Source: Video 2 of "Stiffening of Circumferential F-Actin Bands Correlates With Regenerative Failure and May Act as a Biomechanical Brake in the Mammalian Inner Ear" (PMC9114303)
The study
The authors measure mechanical properties of the sensory epithelium of the utricle, an inner ear balance organ, in mice and chickens of different ages, using micropipette aspiration and atomic force microscopy, and ask what role F-actin at supporting cell junctions plays.

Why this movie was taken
To image actin during micropipette aspiration. Utricles are from transgenic mice expressing a γ-actin–GFP fusion; the bright signal in this greyscale movie should be mainly γ-actin–GFP, although pipette outlines are also visible. Top panel: P0 (newborn); bottom panel: adult (over 6 weeks). The glass aspiration pipette (22.5 µm internal diameter) enters from the left and touches the apical surface of the epithelium; the utricle is on the right. Printed labels give the suction, 0 cm H2O in the first frame and 30 cm H2O in the last. In the standard protocol suction is ramped over 10 s, then held for 10 s; no clock is printed and the times of the 4 frames are not stated. Scale bar 20 µm.

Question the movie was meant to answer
What happens to the actin-labelled apical surface under suction, at each of the two ages?

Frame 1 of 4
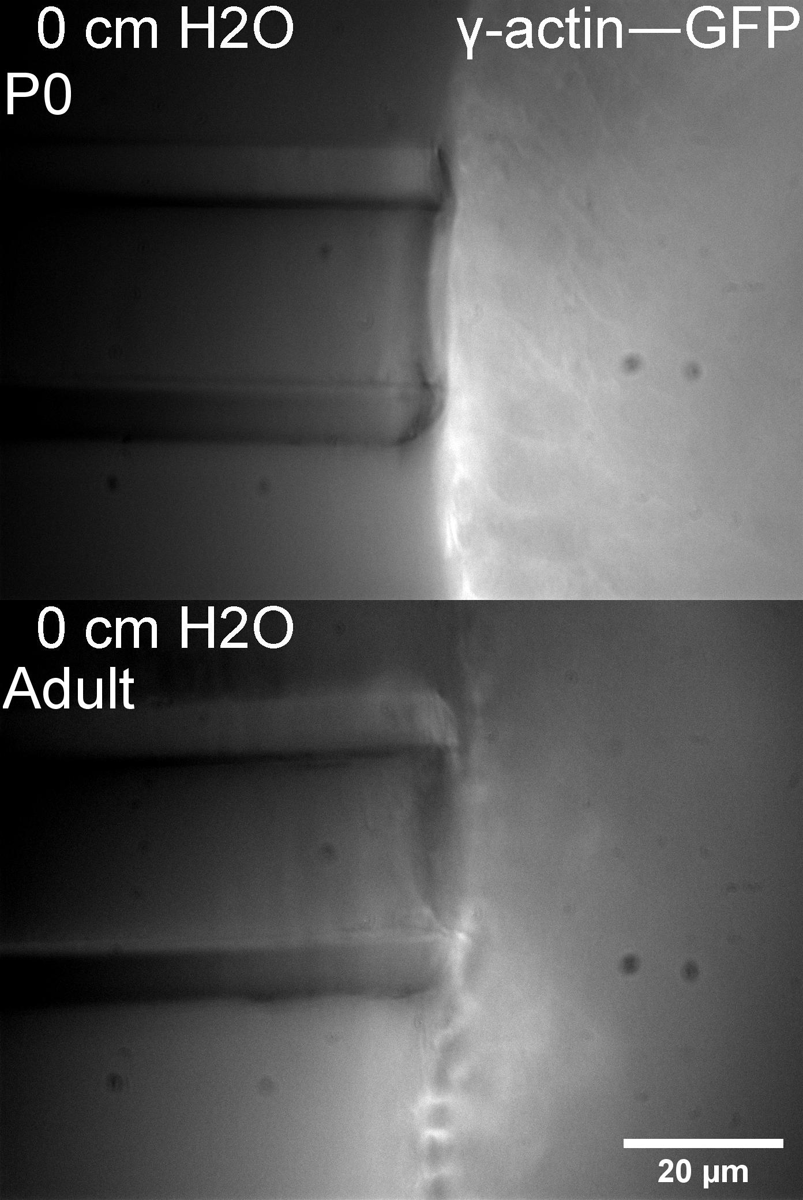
The utricle's sensory epithelium is a sheet of mechanosensory hair cells, each separated from its neighbours by supporting cells. At the apical surface, adherens and tight junctions seal the sheet, and circumferential F-actin belts brace it. Other work shows that these belts thicken greatly in mammalian supporting cells after birth, as the cells lose their readiness to change shape and divide. Suction will pull on a patch several cells wide, testing how far this apical network, together with the cell bodies beneath it, yields at each age.

At 0 cm H2O, both epithelia are at their unloaded baseline, with the apical surface resting against the pipette mouth. The newborn surface carries a nearly continuous γ-actin–GFP line, with faint streaks running into the tissue that are probably lateral cell borders. It bows very slightly into the mouth, perhaps from contact or the curve of the tissue, so later deformation should be judged against this shape. The adult surface is essentially flat at the mouth, and beside the pipette its γ-actin is gathered into discrete bright bars. These probably are thick junctional belts seen edge-on, though hair-cell cuticular plates or bundles could contribute. Out-of-focus fluorescence from the thick tissue means brightness cannot rank actin content between ages.

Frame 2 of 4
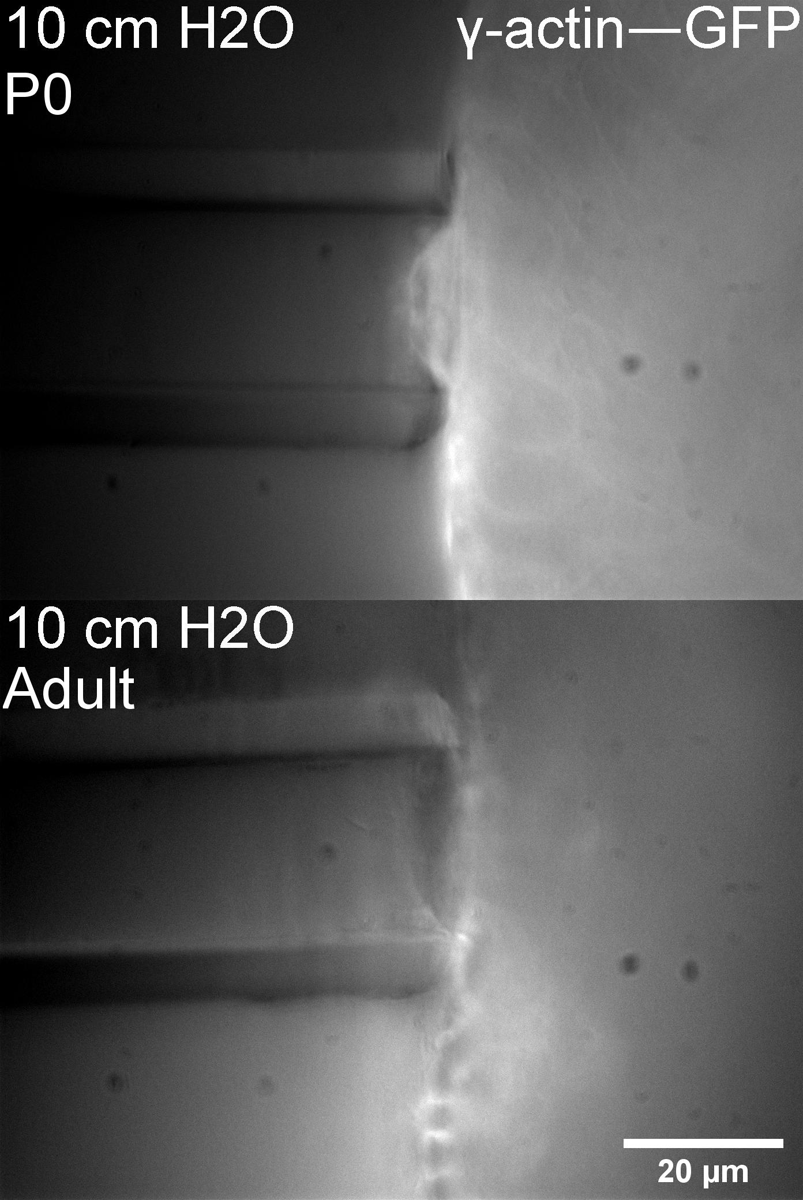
The newborn epithelium is yielding to suction while the adult largely resists it. At 10 cm H2O (about 1 kPa), the P0 apical surface has been drawn into the pipette as a rounded dome roughly 5–6 µm deep, well beyond its slight initial bow. γ-actin–GFP still outlines the dome without an obvious gap, though the line thins on one flank, so the actin-bearing surface appears to bend and stretch with its cells rather than tear or peel away. Darker pockets inside are probably parts of the cells pulled in beneath it. The straight line persisting across the mouth is probably surface outside the focal plane, or the pipette lip. Next to the pipette, the P0 surface barely moves, so the strain is concentrated at the mouth.

The adult surface gives by only about 1 µm across part of the mouth, and its neighbouring actin bars keep their spacing. This fits stiffer junctional belts sharing the load, but does not isolate their contribution from that of the deeper tissue, and a leakier pipette seal could also reduce the deformation.

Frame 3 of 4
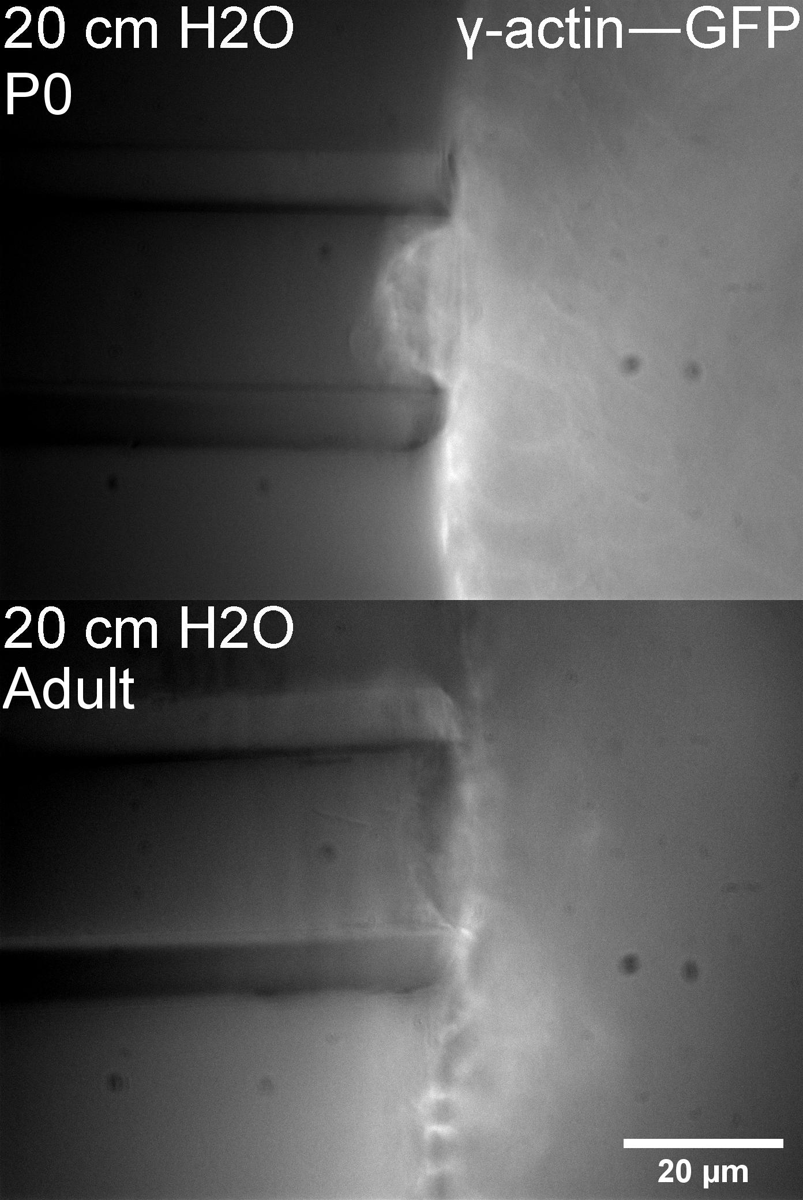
The newborn epithelium keeps yielding as suction doubles to 20 cm H2O (about 2 kPa): its dome deepens by about 3 µm, to roughly 9 µm, and approaches a hemisphere. Doubling the load has not doubled the depth, but the first step included taking up the initial bow and contact slack, so this is not evidence that the apical network has stiffened. A cap this deep has about 1.7 times the area of a flat patch across the mouth, so the newborn cells probably expand their apical surfaces, draw in surface from the pipette rim, or both; on one side of the pipette the neighbouring surface has moved 0.5–1 µm outward. γ-actin–GFP still lines the dome, and the mottled pattern inside is probably cell borders and bodies pulled in together. A much fainter rounded outline now projects about 5 µm ahead of the adjacent bright edge. It is probably an actin-poor membrane bleb, where membrane has lifted locally from its cortex, although an out-of-focus part of the dome cannot be excluded.

The adult surface bows in by no more than 1–2 µm, and its junctional bars keep their spacing, with only a slight shift shared with the pipette.

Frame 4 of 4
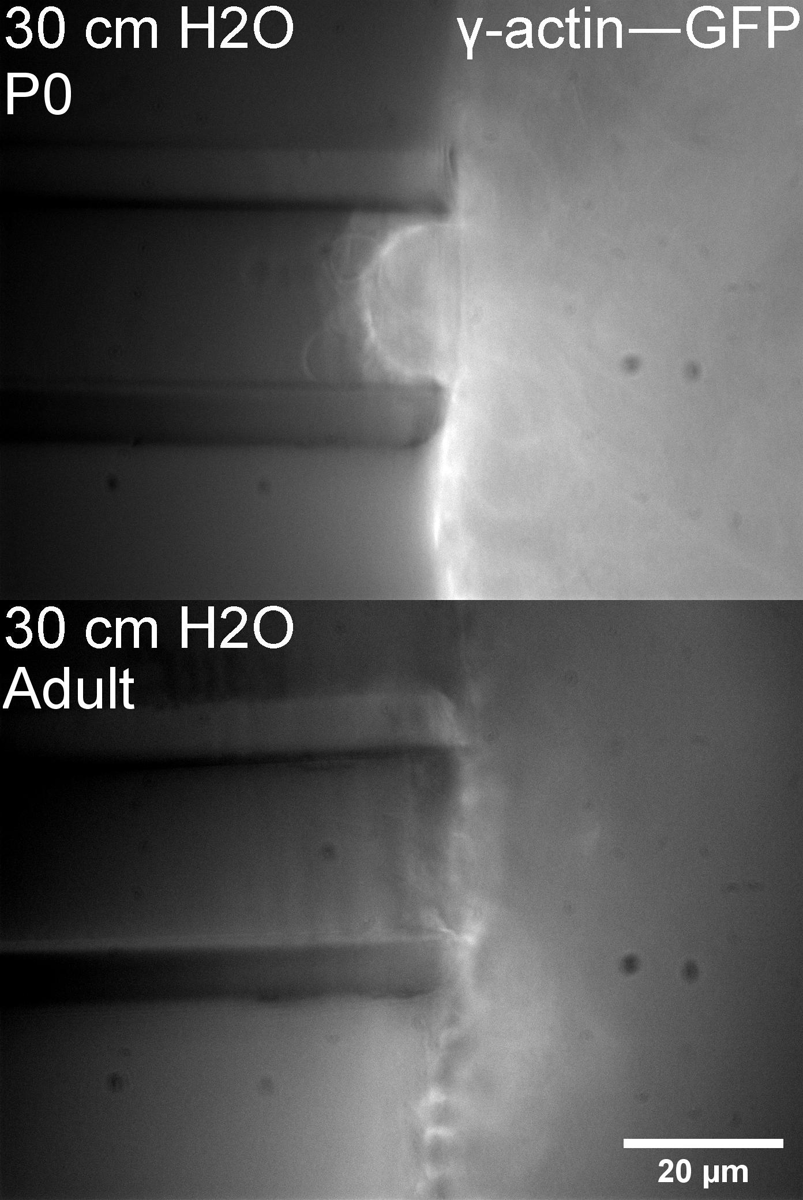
The newborn epithelium is still yielding at much the same rate per step. At 30 cm H2O (about 3 kPa), the P0 dome reaches roughly 11–12 µm; averaged across the mouth, its edge advances about 2.7 µm, as it did in the previous step. The actin-bearing apical network therefore shows no stiffening between these two steps, though unknown hold times mean creep could mask it. The dome is now about hemispherical, with roughly twice the area of a flat patch, yet γ-actin–GFP still outlines it without an obvious tear. The surface on one side of the pipette has now moved 1.5–2 µm outward, so neighbouring tissue may be feeding in.

At least three faint rounded contours now lie ahead of this edge. One, on the flank where a single outline stood before, reaches about 10 µm ahead of the adjacent edge, roughly double its previous projection; another is a nearly complete ring 5–6 µm across. Their roundness, growth and number make actin-poor blebs likelier than out-of-focus dome, so membrane has probably separated locally from its cortex while the junctional sheet stays connected. In aspirated human stem cells, membrane detaches at about 0.15–0.7 kPa (PMC4255193), well below this suction.

The adult surface still resists, with a shallow bow of about 2 µm at most, and its actin bars stay evenly spaced. This difference fits age-related reinforcement by junctional F-actin, but without disrupting actin the movie cannot establish it as the cause.

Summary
The utricle's sensory sheet holds together through apical junctions braced by F-actin belts, and it resists suction through those belts and the cell bodies beneath. No clock is printed, so suction marks the sequence. At 0 cm H2O (frame 1), both surfaces sit at the pipette mouth, the newborn one bowed very slightly. At 10 cm H2O (frame 2), the newborn apical surface forms a dome about 5–6 µm deep. It reaches about 9 µm at 20 cm (frame 3) and 11–12 µm at 30 cm (frame 4); averaged across the mouth, the last two steps each add about 2.7 µm, so no stiffening shows between them. γ-actin–GFP outlines the dome throughout without an obvious tear, so the newborn cells appear to deform as a connected sheet. Faint rounded contours, probably actin-poor blebs, appear ahead of it from 20 cm and are larger and more numerous at 30 cm. The adult surface forms no comparable dome; it bows inward by about 1 µm at 10 cm and at most about 2 µm by 30 cm, and its neighbouring junctional bars keep their spacing.

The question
Under suction, the newborn actin-labelled apical surface is drawn into the pipette as a deepening, apparently continuous dome, whereas the adult surface remains nearly flat. Frames 2–4, compared with frame 1, show this clearly for the two utricles filmed. The movie only partly explains it: stiffer adult junctional belts fit, but deeper tissue, extracellular matrix or a leakier seal could contribute, and actin was not perturbed. Because the dome profile sits beside out-of-focus tissue, individual cells' shape changes and small actin gaps cannot be resolved. One example per age gives no measure of variability, and no frame after release shows whether the dome recovers.

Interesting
First, the rounded contours ahead of the newborn dome (frames 3–4) are probably membrane separating from the cortex, suggesting that membrane attachment fails before junctions do. One grows from about 5 to 10 µm ahead of the adjacent actin edge, and in another aspiration movie from the same study similar round blebs sprout from the dome near full suction. I am fairly confident, though out-of-focus surface remains possible. A membrane dye with hair-cell and supporting-cell markers would test this and identify the source.

Second, the newborn surface on one side of the pipette shifts outward progressively, barely at 10 cm, 0.5–1 µm at 20 cm and 1.5–2 µm at 30 cm, while the surface on the other side moves less than 0.5 µm and the pipette tip stays put. Junctions may pass load to neighbouring cells, or the tissue may have tilted or drifted toward the pipette. Confidence is low; tracking junctions around the rim during suction and release would separate these.

Third, a thin streak inside the adult pipette lengthens along the pipette axis from frame 2 to frame 3, and one near the lip changes shape by frame 4. They may be hair bundles or matrix remnants drawn along by inflow without the surface yielding; inflow would also mean the adult seal leaks somewhat. Confidence is low; labelling stereocilia and otoconial-membrane proteins would identify them.

